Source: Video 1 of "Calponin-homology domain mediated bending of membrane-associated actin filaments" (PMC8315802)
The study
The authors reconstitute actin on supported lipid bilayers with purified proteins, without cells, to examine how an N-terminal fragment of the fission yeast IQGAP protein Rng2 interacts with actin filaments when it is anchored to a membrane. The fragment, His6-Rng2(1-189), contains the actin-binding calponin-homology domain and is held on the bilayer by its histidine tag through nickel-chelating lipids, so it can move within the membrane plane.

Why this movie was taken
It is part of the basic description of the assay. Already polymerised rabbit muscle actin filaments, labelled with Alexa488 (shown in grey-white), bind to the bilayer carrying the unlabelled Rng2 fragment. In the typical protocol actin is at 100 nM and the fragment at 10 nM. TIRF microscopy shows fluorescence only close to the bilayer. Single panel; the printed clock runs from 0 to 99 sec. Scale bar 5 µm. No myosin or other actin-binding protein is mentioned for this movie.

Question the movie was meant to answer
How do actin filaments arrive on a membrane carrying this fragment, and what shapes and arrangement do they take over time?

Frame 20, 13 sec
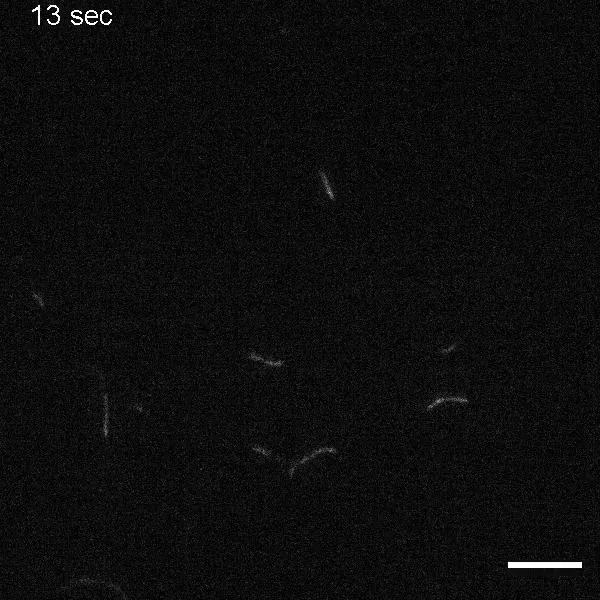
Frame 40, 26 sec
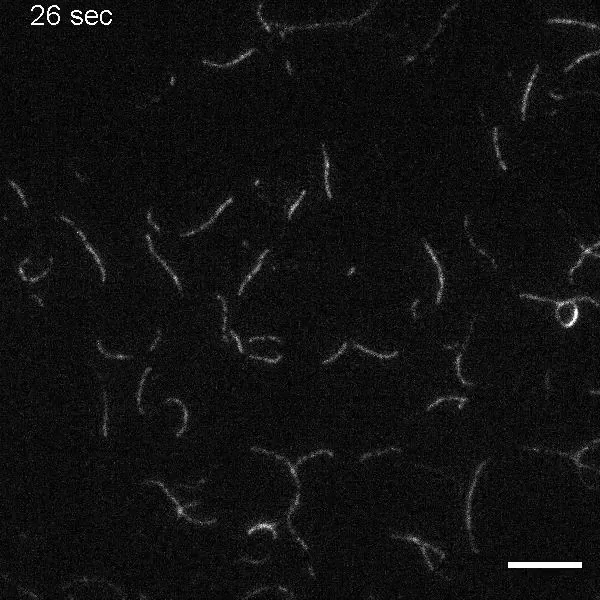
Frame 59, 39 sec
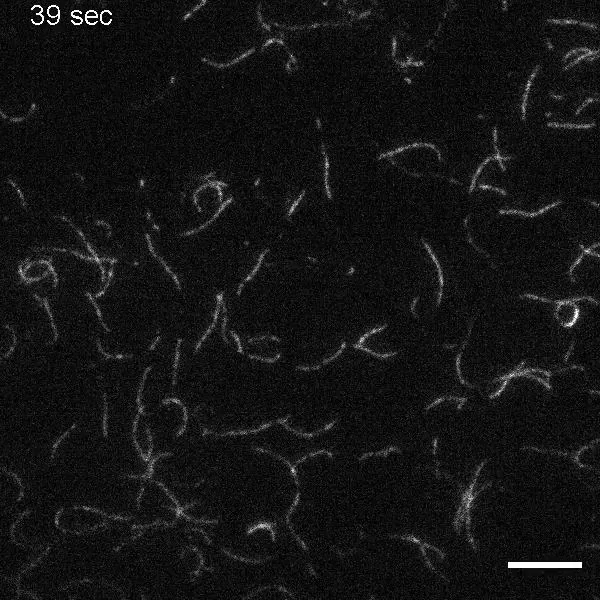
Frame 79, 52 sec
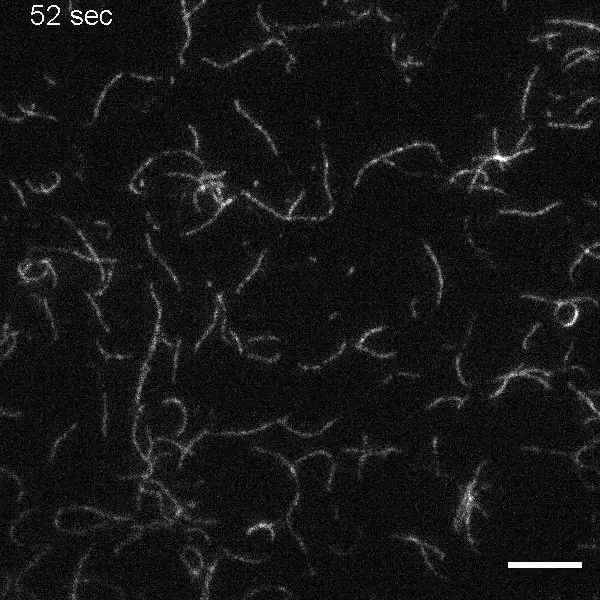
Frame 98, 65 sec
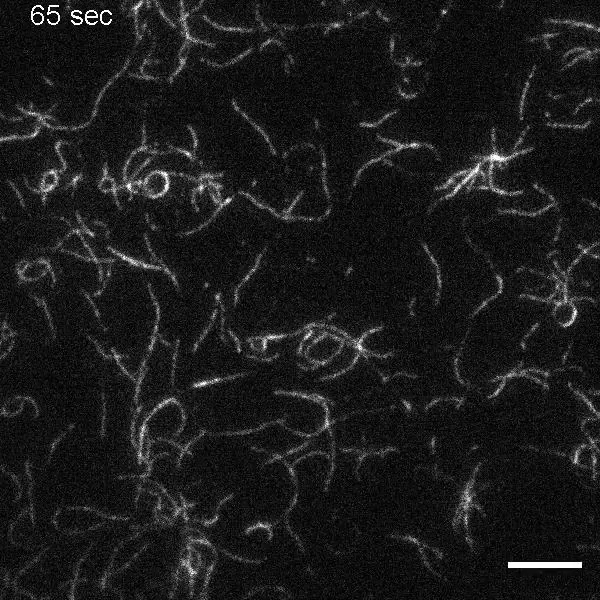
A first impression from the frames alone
Preformed actin filaments wind into micrometre-sized rings on the tethered Rng2 membrane with no motor listed. Seen: at least three structures go from a short or open shape to a closed ring about 1-1.7 µm across within seconds, by a free end sweeping round, and then hold that shape. Known: bare actin has a persistence length near 10 µm, so such rings are energetically costly. Inference: many side bonds to the membrane-held CH domain probably pay for bending as the filament is laid down. A membrane-anchored actin binder that bends rather than only holds actin could help fit stiff filaments to the curvature of a cytokinetic ring.

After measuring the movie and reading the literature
Membrane-held Rng2 fragment curls actin into micrometre rings
In this movie three of the three structures pointed out went from open filaments to closed rings about 0.9 to 1.5 micrometres across on a membrane carrying a piece of the yeast protein Rng2 with no motor listed, which is the source paper's own main result, although most isolated filaments early in the movie are only gently curved.

Two of the tests the first reader asked for cannot be answered from this movie or from what I could read: the fragment in solution only on the same bilayer, and a range of fragment densities. The different-tether control exists in the paper and supports the claim.

Actin filaments are stiff over about ten micrometres, so micrometre rings made without a motor need a cause. Three of three named structures do go from open to closed. The right one fills its circle between frames 34 and 38, the left hook over about ten seconds, and the arc ring at frames 89-94. They measure about 1.4-1.5, 0.9 and 1.5 µm and keep their size. Drift, duplicates and saturation do not explain them.

Several measurements go against the wording. In these three, the landed part hardly moves (median at most 1.1 px between frames) while new contour appears, so this is bending during landing, not a bound end sweeping round; Video 2 does show some swinging. All three rings are unevenly bright or brighten in steps. Extra filaments or extra turns could do this, and the paper shows one filament winding twice. Finally, strong bending is uncommon among isolated open filaments: median 0.30, 0.31 and 0.40 per µm, with 2 of 21, 1 of 20 and 2 of 12 above 1 per µm. That method leaves out closed rings.

The effect is present in five of five other movies opened, all chosen examples.

That the fragment causes the rings is well supported, mainly by the paper's controls. α-actinin and Ezrin tethers bend far less, formin-grown filaments stay straight on Ezrin and ring on curly, glass-bound fragment bends less though with variable replicates, and bending had one handedness in 14 of 14 filaments. The energy explanation, with many side bonds paying for bending, is untested. The authors leave the mechanism open and suggest asymmetric binding. A role in the cytokinetic ring is inference, and PMC9610768 questions it.

This is the source paper's headline result, cited to this very video, and later reviewed. Nothing in the claim is new. What remains is a caution: published curvatures were collected from the tightest downward, so 1.7 per µm describes rings and strong bends, not the typical open filament early in this movie. Low interest.

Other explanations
1. Preformed rings in the stock that simply land: 0.03. For: one Video 6 panel comes up almost whole. Against: 3 of 3 named rings start open; formin-grown filaments ring without a stock. Not directly tested.
2. Any tether, or thermal bends trapped on landing: 0.03 for full rings. For: open filaments here have medians 0.30-0.40 /µm, within the range plotted for α-actinin and Ezrin. Against: control values were also picked highest first, so they are not like-for-like with mine and favour the controls; 14/14 handedness.
3. A second filament or crosslinked ends closes the ring: 0.05 as main cause; about 0.5 that extra filaments add to the left hook and arc ring. For: brightness steps. Against: the first arc is curved beforehand; one filament can wind twice, with intensity rising about 1.5-2 times, which gives the same signal; bundling by fimbrin lowers bending.
4. Contaminating motor: below 0.02. Ring size constant, no myosin in this recipe.
5. Imaging artefact: below 0.01.

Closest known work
Nearest: PMC8315802 (opened; the source): same movie, same claim, with controls; nothing in the reader's claim is left as new. PMC10111394 (opened, passages by search word): 2023 review that already lists this bending, citing Palani et al. PMC9610768 (opened, passages by search word): same CH domain, untethered, alters filament structure at low binding; questions the in vivo role since cells with Rng2 lacking the CH domain still assemble contractile rings. PMC8050101 (abstract opening only): vesicle rings of bundled actin, different mechanism. What is left as new is only an unselected curvature estimate for one movie.

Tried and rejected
A landing-direction rule: the 3 named rings run counter-clockwise, but the left-edge loop at frames 31-35 and Video 2 run clockwise. Clean single-filament closure: not shown in 3 of 3. Arrival-time map: good for finding events, too coarse at 1 s to count handedness. A bound end swinging: rejected for these three, but Video 2 shows some swinging. Preformed rings, drift, duplicates and saturation as the cause: rejected.

